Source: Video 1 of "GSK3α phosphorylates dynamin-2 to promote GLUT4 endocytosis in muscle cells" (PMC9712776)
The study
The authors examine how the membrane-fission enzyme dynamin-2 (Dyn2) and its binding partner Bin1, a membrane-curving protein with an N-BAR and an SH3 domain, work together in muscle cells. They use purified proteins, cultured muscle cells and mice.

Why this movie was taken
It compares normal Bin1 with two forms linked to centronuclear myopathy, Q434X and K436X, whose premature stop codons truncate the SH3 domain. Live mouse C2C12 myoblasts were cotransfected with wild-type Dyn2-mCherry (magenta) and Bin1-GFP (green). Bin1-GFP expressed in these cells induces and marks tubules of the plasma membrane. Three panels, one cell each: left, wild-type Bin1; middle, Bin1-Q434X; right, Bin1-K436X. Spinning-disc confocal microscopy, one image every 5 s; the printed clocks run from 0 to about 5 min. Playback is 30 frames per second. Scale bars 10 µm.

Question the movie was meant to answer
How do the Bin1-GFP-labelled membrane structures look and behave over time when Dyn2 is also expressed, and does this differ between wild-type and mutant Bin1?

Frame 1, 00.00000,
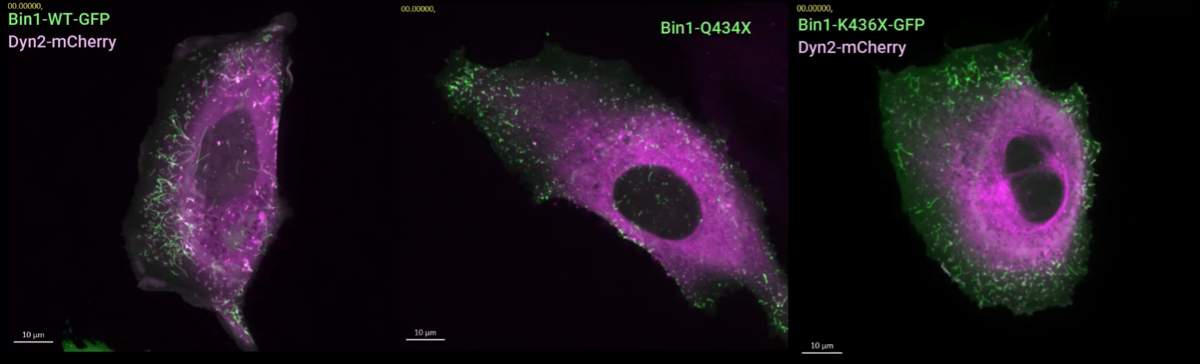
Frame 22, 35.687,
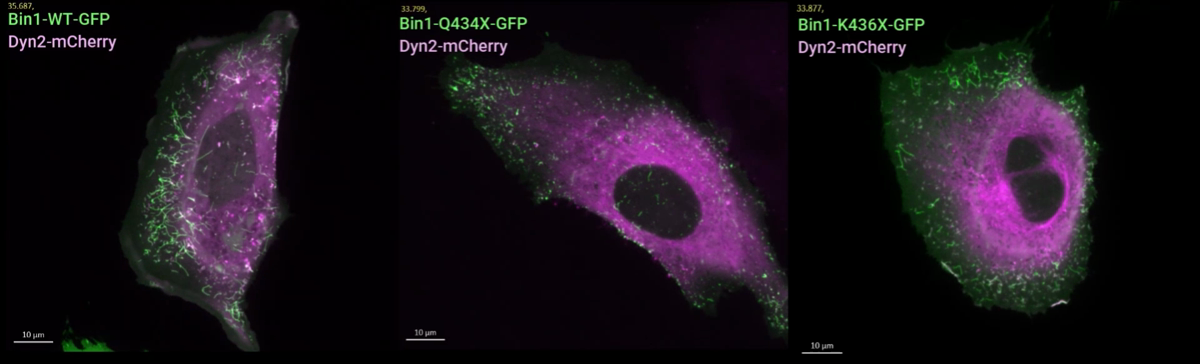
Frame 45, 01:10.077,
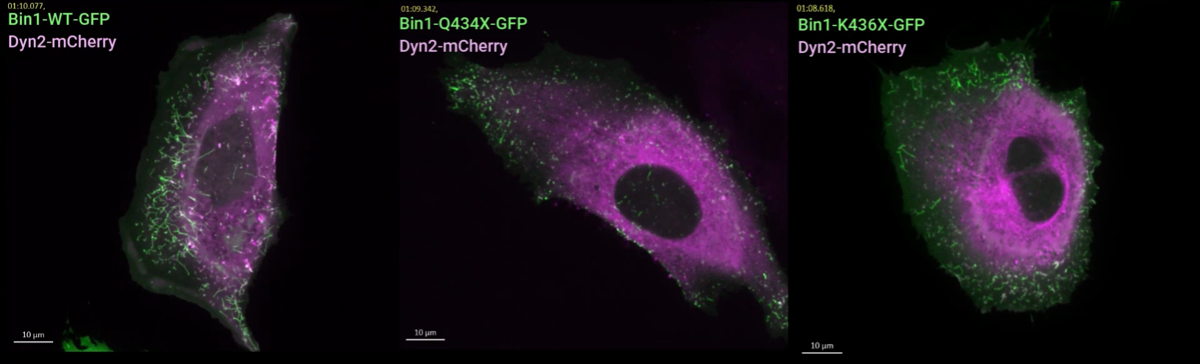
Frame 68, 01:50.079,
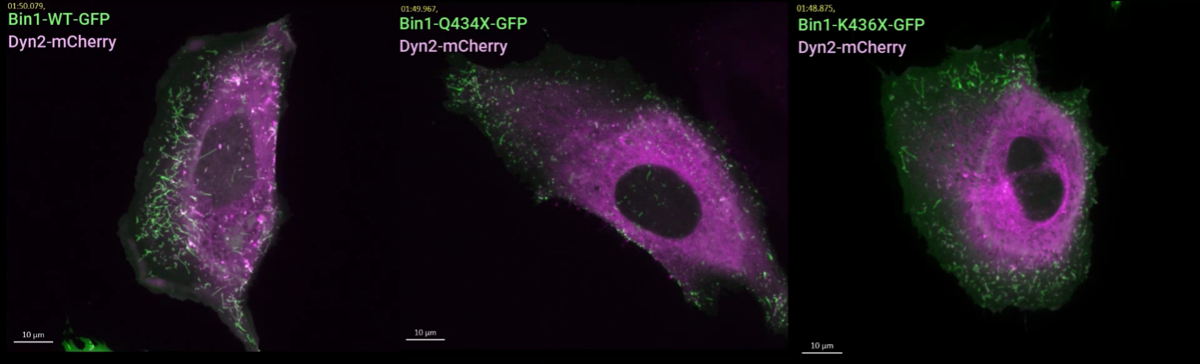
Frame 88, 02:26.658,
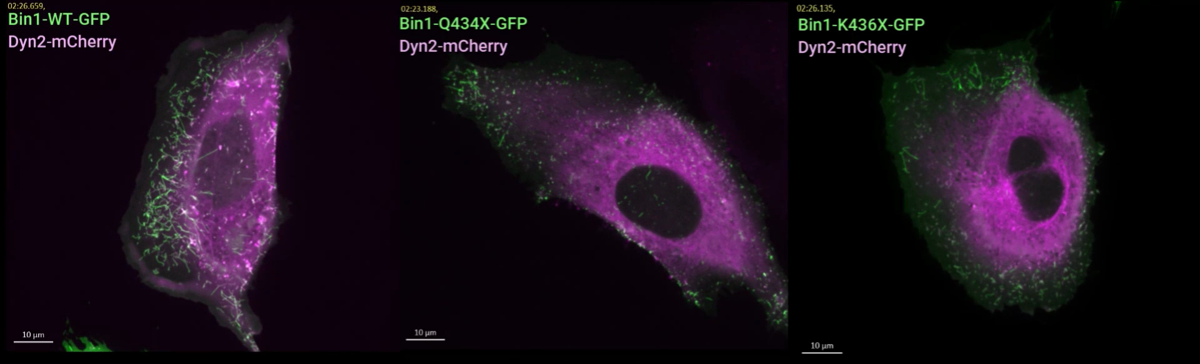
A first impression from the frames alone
A Bin1 tubule grows to a pre-existing Dyn2 spot, slows on approach and stops there. Frames: the spot is present from the start and stays fixed. The thread tip advances at about 0.03 µm/s, slows to about 0.01 µm/s, meets the spot near 2:10, then stays joined or apposed without visible cutting or overshoot. Established: Bin1 can suppress Dyn2 GTPase activity, and endocytic Dyn2 bursts usually last tens of seconds. Inference: the spot could be a docking site, a barrier, a stalled assembly on another membrane, or the far end of a pre-existing track along which Bin1 loads. In the last case, apparent growth would be Bin1 spreading along membrane that already exists.

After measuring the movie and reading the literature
Membrane tubule grows past a bright dynamin spot
In one living muscle-precursor cell, a thin Bin1-coated thread lengthens until it touches the edge of a long-lived dynamin-rich spot, but it slows before contact, keeps creeping along the spot's rim afterwards, and a second thread with no bright spot ahead slows in the same way.

Bin1 bends the plasma membrane into tubules, and dynamin-2 (Dyn2) can cut them. The first reader saw, in the wild-type cell, a Bin1 thread grow to a fixed Dyn2 spot, slow on approach and stop. Three decisive tests cannot be run here: whether thread and spot lie at the same height, whether membrane already joins them, and whether many tracked tips reach spots more often than chance.

What is seen, once: the tip closes from 3.84 um to 1.65 um of the spot centre in the first minute and the gap fills at about 115-135 s. Growth falls from 0.031 to about 0.010-0.014 um/s. The tip is sharp, and no cut is seen.

Several parts of the description fail. The spot drifts about 1.9 um. It contains Bin1 as well as Dyn2. The thread touches its lower flank, not its centre. Nor does it stop: the end creeps along the rim from -3.0 px to 0 px relative to the spot centre over the next 100 s, about 0.01 um/s in the lab frame, and levels off only after about 230 s.

The slowing is not explained by the spot. It begins 1.65 um from the spot centre, and the one clean control thread in the same cell slows from 0.023 to 0.010 um/s over the same periods with only faint Dyn2 peaks ahead. A shared change in focus or cell shape may contribute.

Across whole cells, tubule ends show no clear excess near Dyn2 spots over shafts in 0 of 3 Video 1 cells and 0 of 3 Video 2 cells. Two results go against my reading. Over the wild-type nucleus, ends do exceed shafts near the brightest spots, 0.063 vs 0.005, though with few ends and probably mostly from this thread counted repeatedly. And thread 2 keeps extending to 300 s while thread 1 levels off, so a late effect of the spot is possible. By chance alone, a random advance of this length over the nucleus meets a strong spot in 5-9% of trials and a moderate one in 19-26%.

The source paper uses the movie for fission frequency; the figures viewed and response figure iv, apparently the same cell at another site, do not show this meeting. Growth speeds in this system are published: 0.04 um/s with BIN1 alone, 0.01 with dynamin 2 (PMC7949082).

Conclusion: ordinary tubule growth and probably a chance meeting. Weak capture by a Bin1+Dyn2 cluster is not excluded, but rests on one event.

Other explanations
1. Docking/capture at the cluster (about 10%). For: lasting apposition; nuclear end excess at bright spots. Against: flank contact, sliding by about 0.8 um relative to the spot, no whole-cell end excess in 0 of 3 cells per movie; the nuclear excess is not independent of this event.

2. Barrier that halts growth (about 4%). For: plateau after about 230 s while thread 2 continues. Against: slowing precedes contact; the end creeps on for about 100 s after contact.

3. Bin1 loading along a pre-existing membrane track (about 7%). For: spot contains Bin1; no membrane dye to exclude it. Against: neither channel bridges the gap before about 110 s; flank, not centre, contact.

4. Focus or nuclear-shape change revealing an existing thread (about 9%). For: 2 other threads lengthen over the same period, 15-s steps correlate 0.84 and 0.75; dots over the nucleus converge; measured nuclear area changes from about 4,500 to 5,900 px. Against: tip edge stays sharp, dots keep their brightness; residual correlation of threads 1 and 2 after trend removal is -0.35, itself affected by a bad fit.

Overlap at different heights fits the best explanation and cannot be tested.

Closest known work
PMC7949082 (opened), nearest. Same: live C2C12 BIN1-GFP tubules with dynamin 2; growth 0.04 +/- 0.03 um/s with BIN1 alone, 0.01 +/- 0.002 with dynamin 2. Differs: no meeting with a discrete dynamin spot in passages read. Left as new: one tubule meeting one persistent Bin1+Dyn2 cluster without being cut, cause untested.

PMC10281672 (opened). Same: live Bin1-GFP tubules, 64 nm/s. Differs: tubules start at caveolin-3 rings; no tip arrival.

PMC7381618 (opened). Same: tubule capture idea. Differs: captured by contractile apparatus/SR in zebrafish.

PMC7070051 (opened). Same: BIN1 and DNM2 enrich together at podosome rings. Differs: fibroblasts, no tubule arrival.

PMC5663480 (not opened; abstract): endophilin inhibits dynamin fission.

Searches in checks found no such arrival.

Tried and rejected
- Spot causes the initial slowing: rejected; thread 2 slows alike with only faint Dyn2 peaks ahead (1 of 1 clean control).
- Whole-cell preference of ends for Dyn2 spots: not found in 3 of 3 cells of Video 1 (two show fewer, K436X slightly more but within error) or 3 of 3 of Video 2 (no interval computed). My first draft said Video 1 ends were no closer in any cell; the K436X point estimate and the nuclear subset go the other way and are now stated.
- Clean stop at the spot: rejected.
- Pure field drift: rejected for thread 1 (tip about 7 px, spot about 2 px in 60 s).
- Thread 3 as control: dropped, it moves largely with nearby dots.
- Automatic tip fits after about 130 s lock onto the spot; the late length slope of thread 1 in a check is spoiled by a bad fit. Spot-centred profiles replaced them.

